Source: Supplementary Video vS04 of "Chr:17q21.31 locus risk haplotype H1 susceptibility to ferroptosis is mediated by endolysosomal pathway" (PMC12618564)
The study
The authors make neurons from human iPSCs of healthy donors carrying the H1 or H2 haplotype of the chr:17q21.31 (MAPT) locus. They impose mild chronic oxidative stress by leaving antioxidants out of the medium for weeks, and ask whether the genetic background affects the response.

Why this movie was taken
It is one of four matching time-lapses (H1 and H2, each with and without antioxidants). This one shows live H2 neurons (line uilk) at day 8 of NGN2-driven differentiation, after 5 weeks without antioxidants (-5wAO). Cells are labelled with Calcein-AM, a live-cell dye used here to show cell bodies and axons, displayed in greyscale. Single panel, spinning-disk confocal, 16 frames, one every 20 min for 5 h. The printed clock runs from 00:00 to 05:00 and is marked "min", but the paper's timing means it reads hours:minutes. Scale bar 100 pixels; size in µm not given.

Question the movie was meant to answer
What happens to the axons and cell bodies of H2 neurons over 5 h after prolonged culture without antioxidants?

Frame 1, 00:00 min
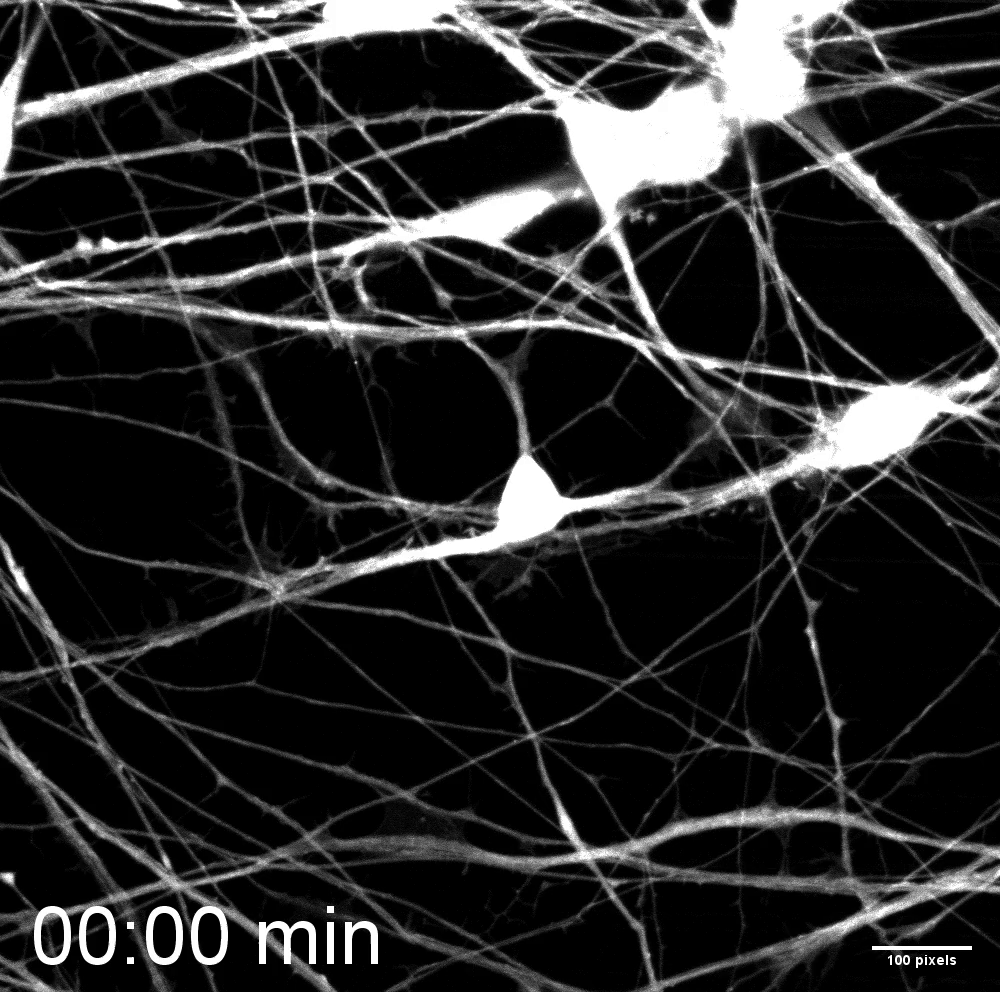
These are young human neurons, eight days into NGN2-driven differentiation, wiring themselves into a network. Their cell bodies, some clustered and others single, send out neurites that run alone or gather into bundles. Microtubules hold these processes open and serve as tracks for motors carrying mitochondria and membrane outward; tau, encoded by MAPT in the 17q21.31 locus, binds those microtubules. Long, thin axons have a large surface to maintain and high energy demand, so in other neurons oxidative damage often shows there first, as beading, retraction or fragmentation. The experiment asks whether H2 neurons keep their axons after five weeks without added antioxidants.

At the start, the network is alive and largely intact. Esterases have converted Calcein-AM to its fluorescent form and the membranes have retained it, filling somata and processes; the somata are saturated, so their internal state cannot be judged. Most axons are smooth and continuous across the field, with only occasional swellings. Fine side protrusions and faint, spread sheets, probably filopodia and growth-cone-like lamellae, suggest that the neurites are still exploring. A few small bright bodies beside the large cluster could be blebs, debris or neurite tips. One frame cannot show whether this structure is stable.

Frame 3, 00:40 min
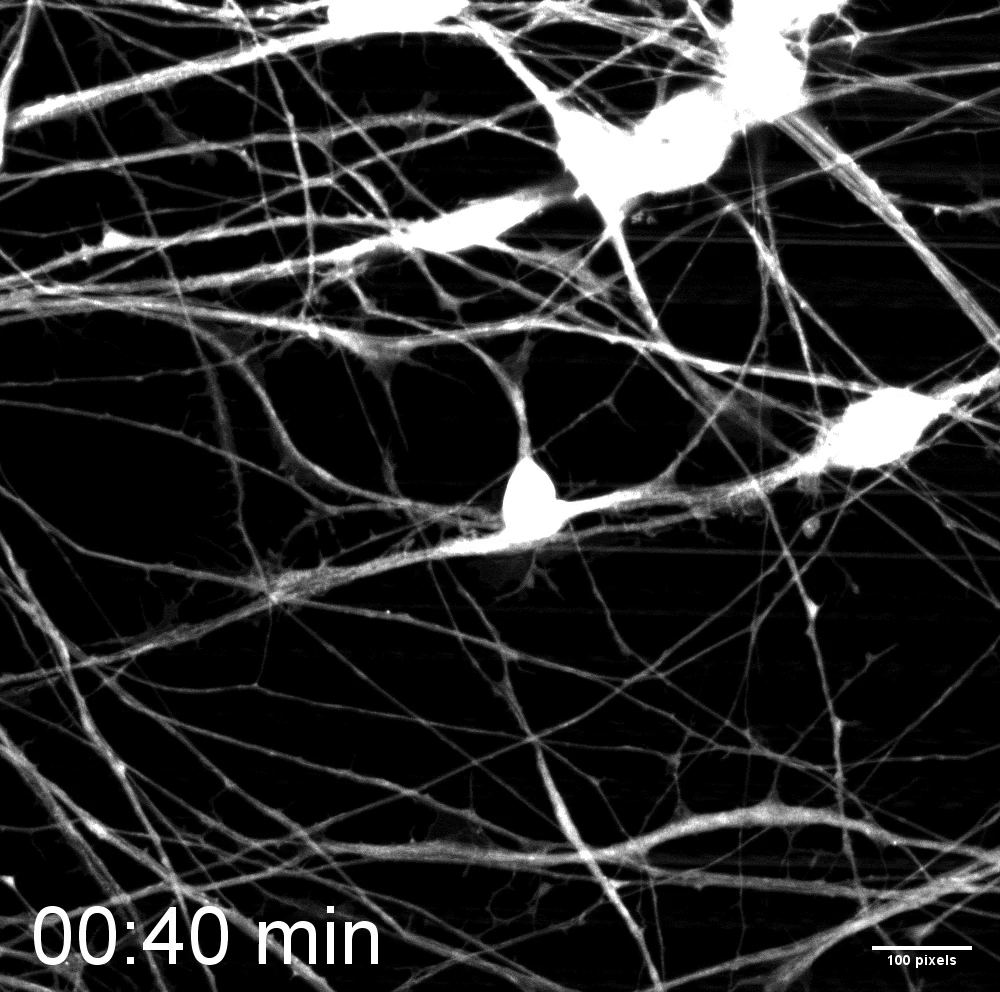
The neurons are remodelling their processes while the network stays intact. Under the axon bundle above the single neuron, a faint lamella spreads by 00:20, then becomes a thicker, brighter triangular expansion with fine spikes by 00:40. A second flared sheet shifts along the neurites beneath the elongated soma. Both look like growth cones or actin-rich waves using existing axons as tracks, probably driven by actin assembly at their edges; Calcein shows cytoplasm, so actin itself is unseen. This supports the earlier reading that neurites are still exploring. The single central neuron meanwhile empties part of its thick left-hand process, whose filled stretch shortens toward the soma. A short side process with a splayed tip appears near the beaded axon below the right-hand soma.

Neighbouring swellings on an upper-left neurite move and become one larger varicosity, which could reflect cargo, cytoplasm or a travelling growth cone rather than damage. A faint small body below the right-hand soma, present from the start, becomes brighter and ring-like by 00:40, possibly a bleb, vesicle or curled process tip. The long axons remain continuous and the somata keep their dye, so these frames show no widespread beading, fragmentation or membrane failure.

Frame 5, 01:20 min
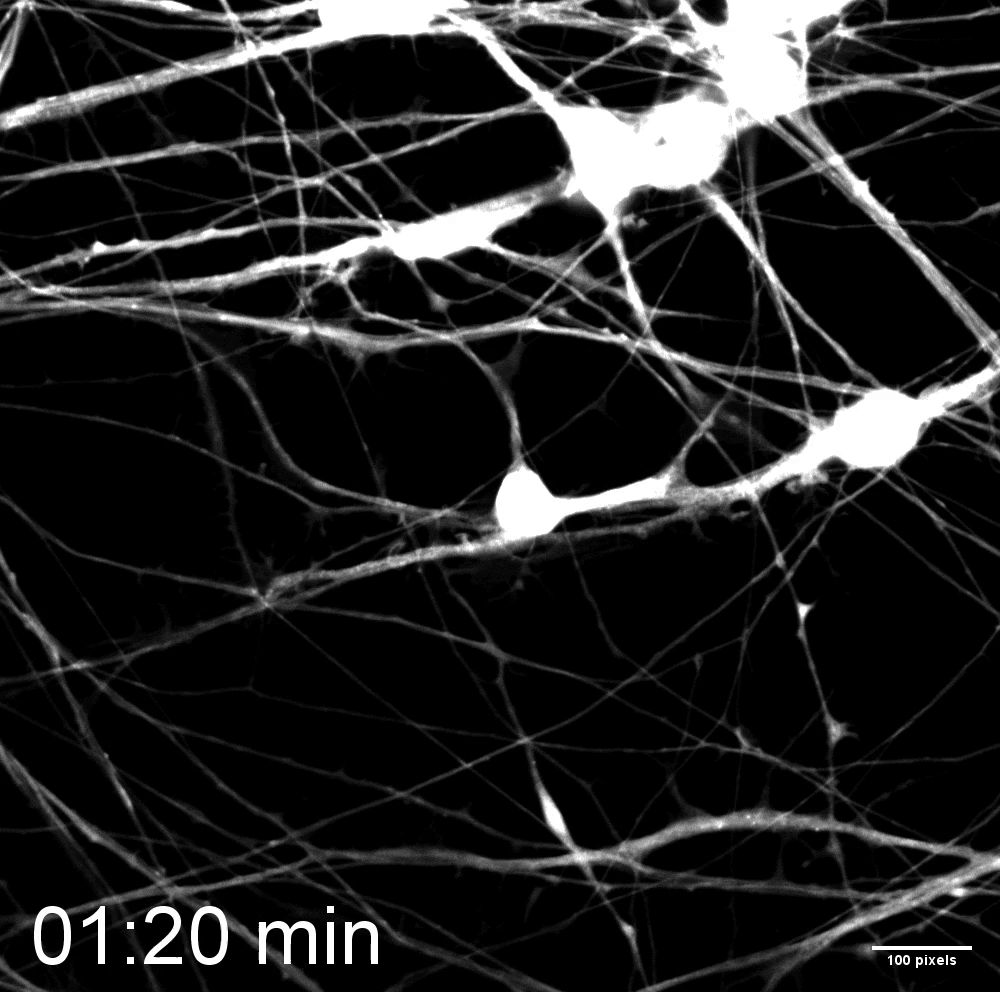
The neurons are shifting cytoplasm along their processes, and some of the earlier swellings prove reversible. The central single neuron fills its right-hand process into a thick trunk ending at a webbed branch point, while its opposite, left-hand base thins and its soma rounds up. This could be microtubule-based bulk transport, actomyosin contraction or early somal movement. A neurite below the upper cluster also thickens back to its soma.

In the lower centre, a broad axon segment condenses into a spindle-shaped swelling, with a smaller one further along. That could be a travelling cytoplasmic packet or early beading; the axon still runs between them. The merged upper-left varicosity splits into smaller ones, which argues against fixed damage there. The triangular lamella flattens, as expected of a transient wave, and the splayed side process is no longer visible. Small lobes beneath the right-hand soma may be ruffles or blebs. Fine lower axons dim together, so focus or bleaching is likelier than dye leakage, and no axon clearly breaks.

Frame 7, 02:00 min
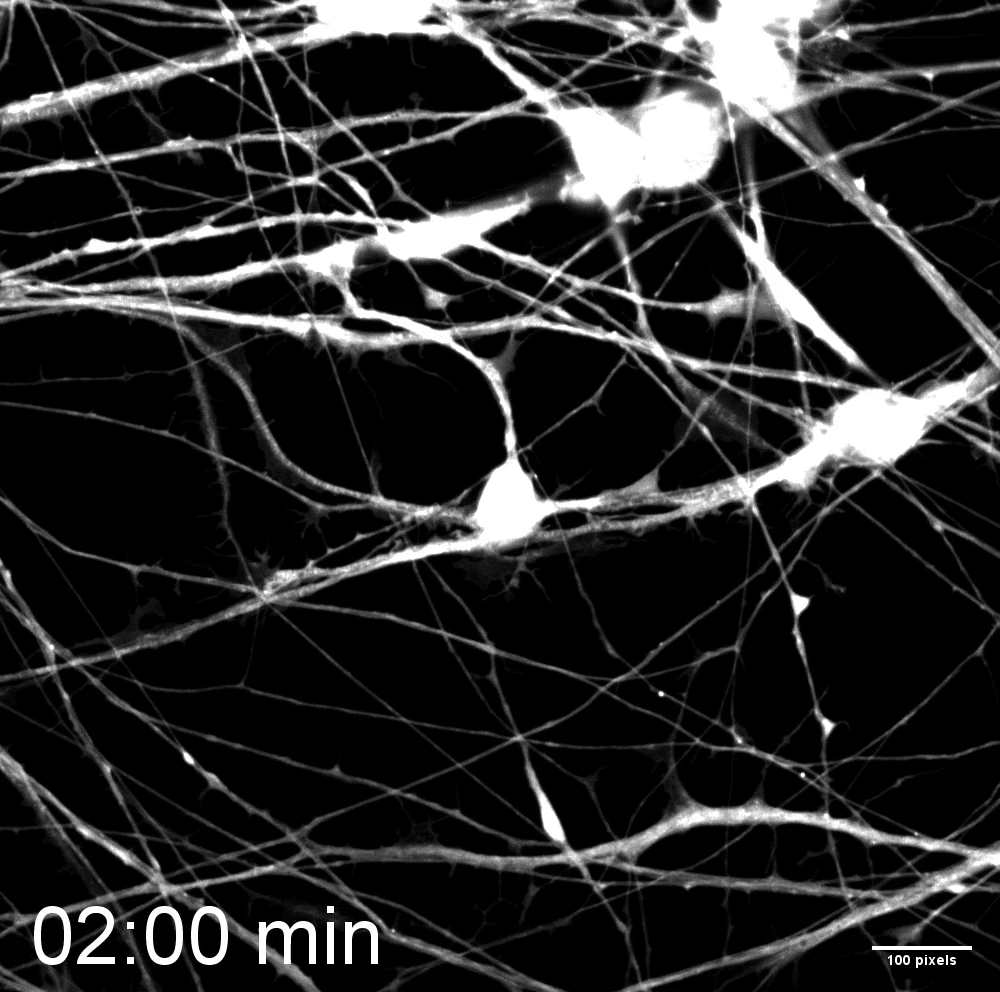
The neurons keep redistributing cytoplasm among their processes, and in the central neuron the flow now seems to run inward. Its thick right-hand trunk thins, so that volume was a temporary allocation. Its upward process, which passes through the axon bundle to the neighbourhood of the elongated soma, brightens along its length by 01:40; by 02:00 it is widest around and beyond the bundle and narrow just above the soma. Filling from the soma should leave the base widest, so a packet of cytoplasm is probably entering from the far end. A bright, splayed body swells beside the elongated soma, close to where this process leads.

Near the upper cluster, a thickening moves down a neurite, away from the soma, as the proximal part narrows, probably another transported packet. Beside it, a spiky growth cone becomes distinct by 01:40 and spreads a faint sheet to that neurite by 02:00; contact cannot be proved in projection. The elongated cell's bright link to the cluster recedes to a faint bridge, consistent with retraction or a focus change.

The spindle swelling and the paired varicosities on the right persist almost in place, so local stalling or early beading remains possible, but their axons stay continuous. The fine lower axons regain signal, making focus or acquisition more likely than bleaching for their earlier dimming.

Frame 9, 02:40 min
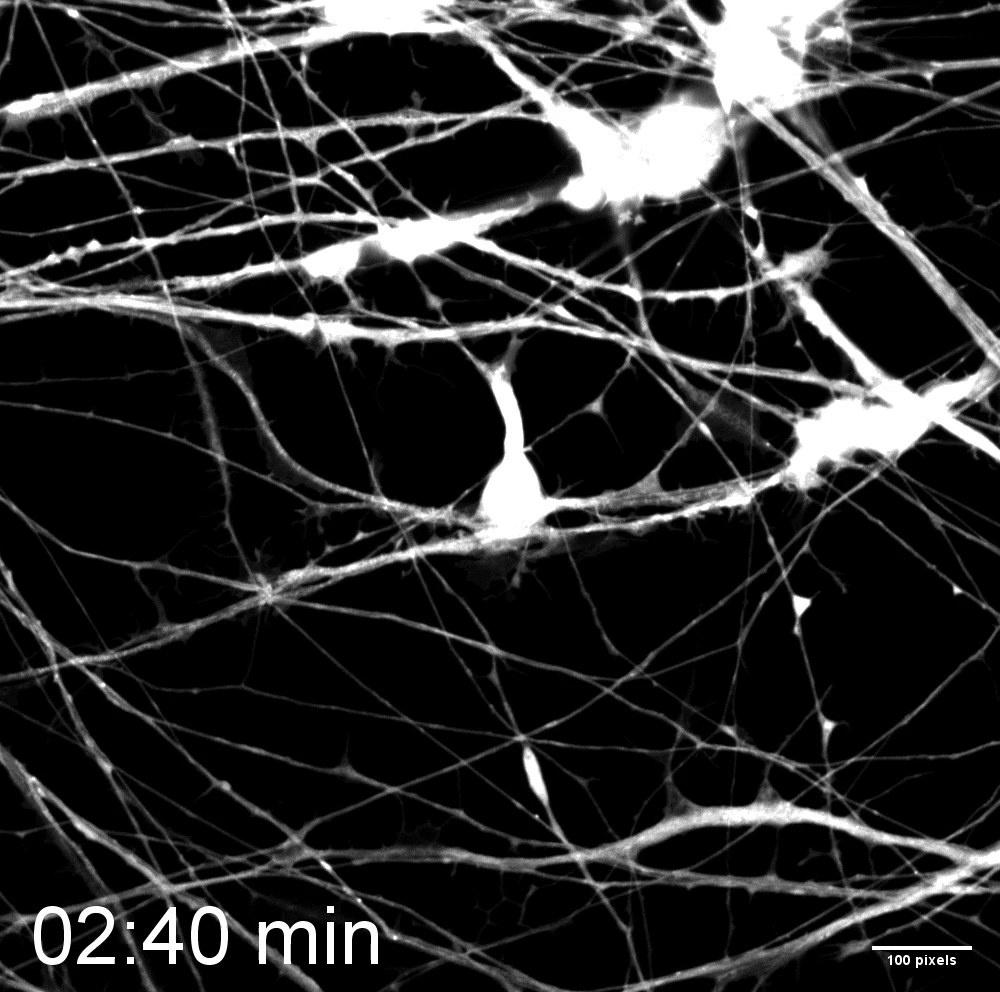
The neurons keep extending and retracting processes, with no widespread axon loss. The growth cone near the upper cluster crosses the neighbouring neurite by 02:20, when its sheet and filopodia already lie on the far side, and by 02:40 it holds a brighter body there with a continuous axon behind. It therefore did not stop at that neurite; actin and adhesion at its edge probably pulled it on.

The thickening on that neurite moves on, leaving a thin, beaded stretch behind, and a bright segment emerges beyond the right-hand soma. This fits a travelling cytoplasmic packet, though a slender migrating soma is possible.

In the central neuron, the bulge in the upward process is widest near the bundle at 02:20 and by 02:40 fills only the stretch next to the soma, with thin strands left behind. With the earlier order, this is movement toward the soma, perhaps helped by actomyosin contraction. The right-hand soma extends a bright tongue along its bundle toward the central neuron at 02:20; by 02:40 the tongue is gone and the strand onward is brighter, so material may be passing that way.

The spindle swelling shortens and shifts upward, weakening the case for fixed beading there. The right-hand varicosities persist, and a new compact swelling appears by 02:40 on a thin axon farther right that was smooth at 02:20. The elongated cell's bridge to the cluster brightens again, so its earlier fading was not lasting retraction.

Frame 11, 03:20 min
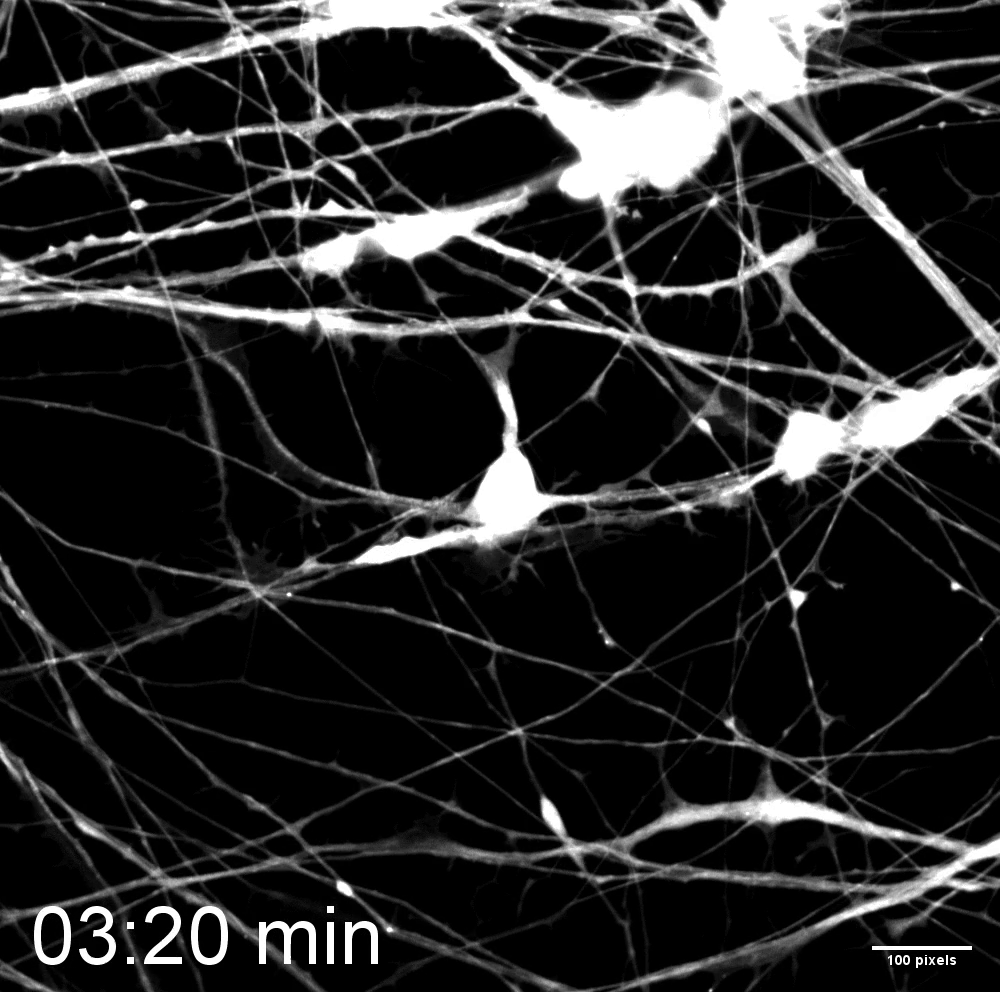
The neurons continue to pass volume along their processes, and the two swellings that could be followed prove mobile. The thick segment near the right-hand soma is gone by 03:00, leaving a thin, continuous neurite. Something therefore travelled through, a cytoplasmic packet or a slender migrating soma; whether it left along the axon or joined the cells there is unresolved.

The central neuron narrows its upward process while a bright, thick stretch appears beside its left base by 03:00 and reaches farther outward by 03:20. The strand from the right-hand soma dims over the same time, so a body gliding along the bundle past the central soma fits; volume delivered by the upward process and passed on is the alternative. The right-hand soma, longer and marked only by a faint seam at 03:00, is clearly pinched into two by 03:20, probably two neighbouring cells moving apart.

The growth cone spreads at 03:00, then narrows to a filopodia-bearing club with little net advance, suggesting a pause. The spindle swelling now slides downward along its axon, and the lower right-hand varicosity shrinks, further weakening fixed beading there. The upper one persists, and the new swelling farther right holds its position. No axon clearly breaks.

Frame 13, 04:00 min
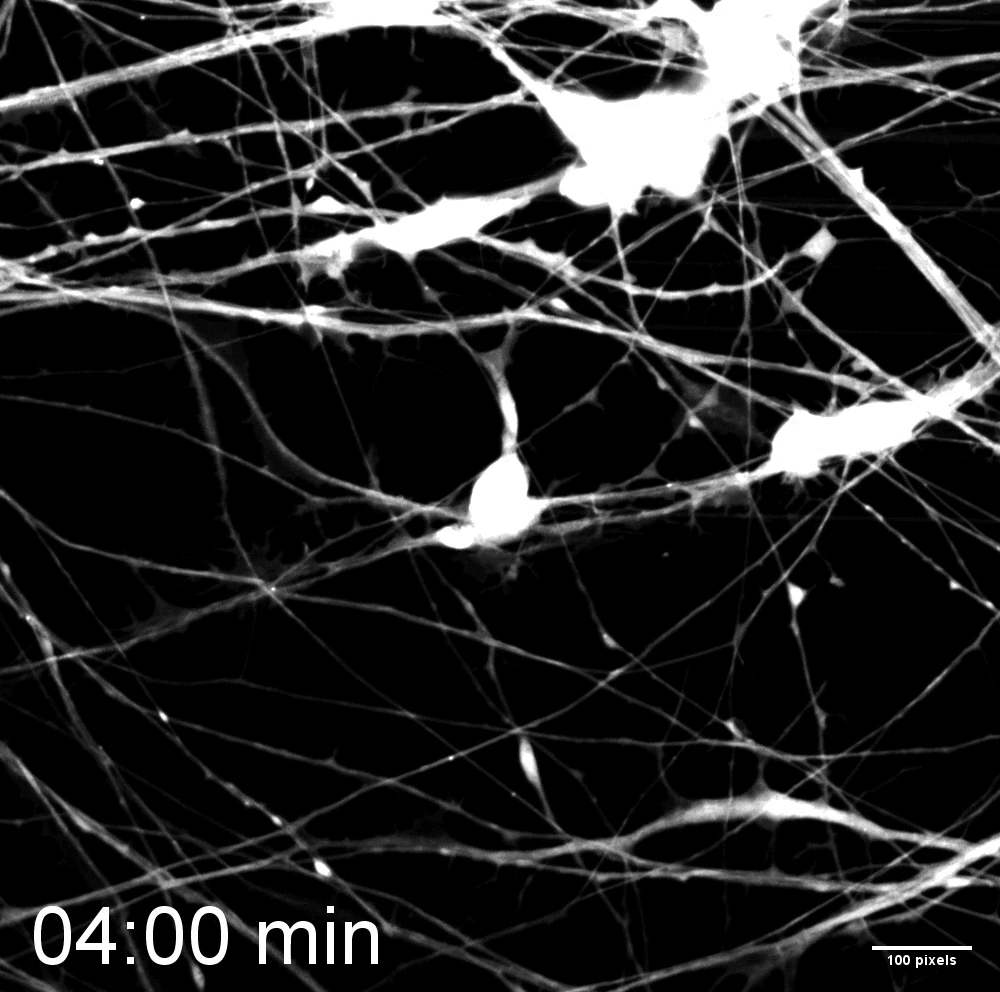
The neurons keep pulling volume back and forth, and several shifts from the last interval reverse. The thick stretch beside the central neuron's left base shortens to a small lobe against the soma by 03:40 and stays there at 04:00. A smaller lobe sits on the opposite side at 03:40 but is gone by 04:00. This fits withdrawn cytoplasm, or bodies gliding along the bundle. The right-hand somata close their gap and are one outline by 04:00, so the earlier separation was temporary: neighbours moving together again, or one cell that had pinched.

The elongated cell shifts its bright mass toward the cluster, leaving a thinner, spiky trailing process. That suggests somal translocation, probably pulled by microtubules and actomyosin.

The growth cone broadens at 03:40, then compacts into a bulb with few filopodia and barely advances, extending its pause; collapse is possible. The spindle swelling reverses upward, and a swelling on a lower-left axon moves up its own track. Bidirectional motion argues against fixed beading there, though small beads dot that axon. The swelling on the far-right axon is different: it stays in place, and by 04:00 smaller beads line the axon on both sides of it, so local early beading is plausible there. The axons stay continuous.

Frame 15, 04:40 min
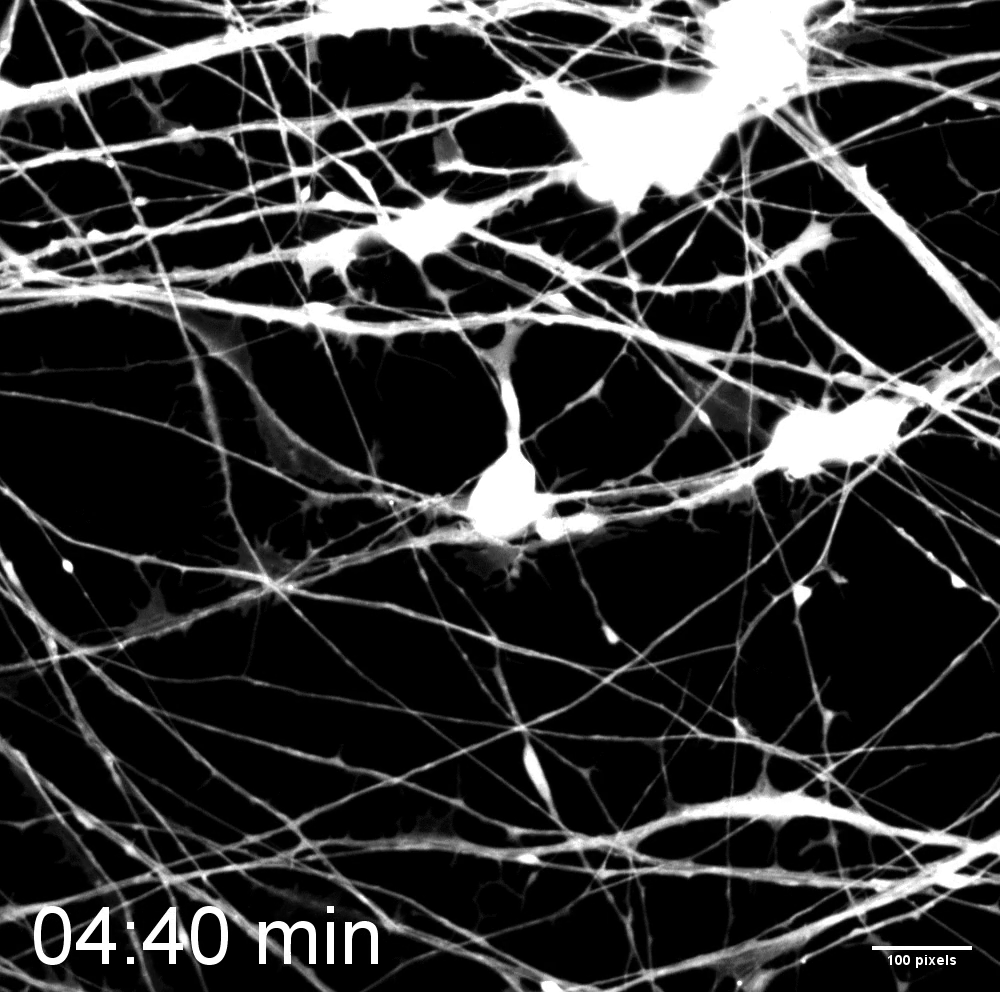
The neurons keep their processes motile, and two uncertain events now become clearer. The lobe at the left base of the central neuron is gone by 04:20, while a similar two-part lobe lies against the opposite side and persists. This favours a body or swelling gliding along the bundle past the soma, though the small lobe seen briefly on that side at 03:40 leaves separate protrusions possible.

The compacted growth cone widens by 04:20 and flares with new filopodia by 04:40, so it had paused rather than collapsed; actin assembly has probably resumed. A new process from the cluster, ending in a faint sheet, appears by 04:40, probably fresh outgrowth.

The elongated cell's mass draws back into a compact, angular soma, leaving a thinner, spiky bridge to the cluster, so its last shift was reversible. The lower-left swelling turns back down its axon by 04:20 and by 04:40 has spread into a low, elongated thickening, so it dispersed without a visible break. Another compact swelling appears on a very thin axon farther left at 04:20. The fixed swelling on the far-right axon enlarges, still flanked by beads, and remains the best candidate for local stress. Fine axons look brighter across the field, probably from focus or acquisition, and remain continuous.

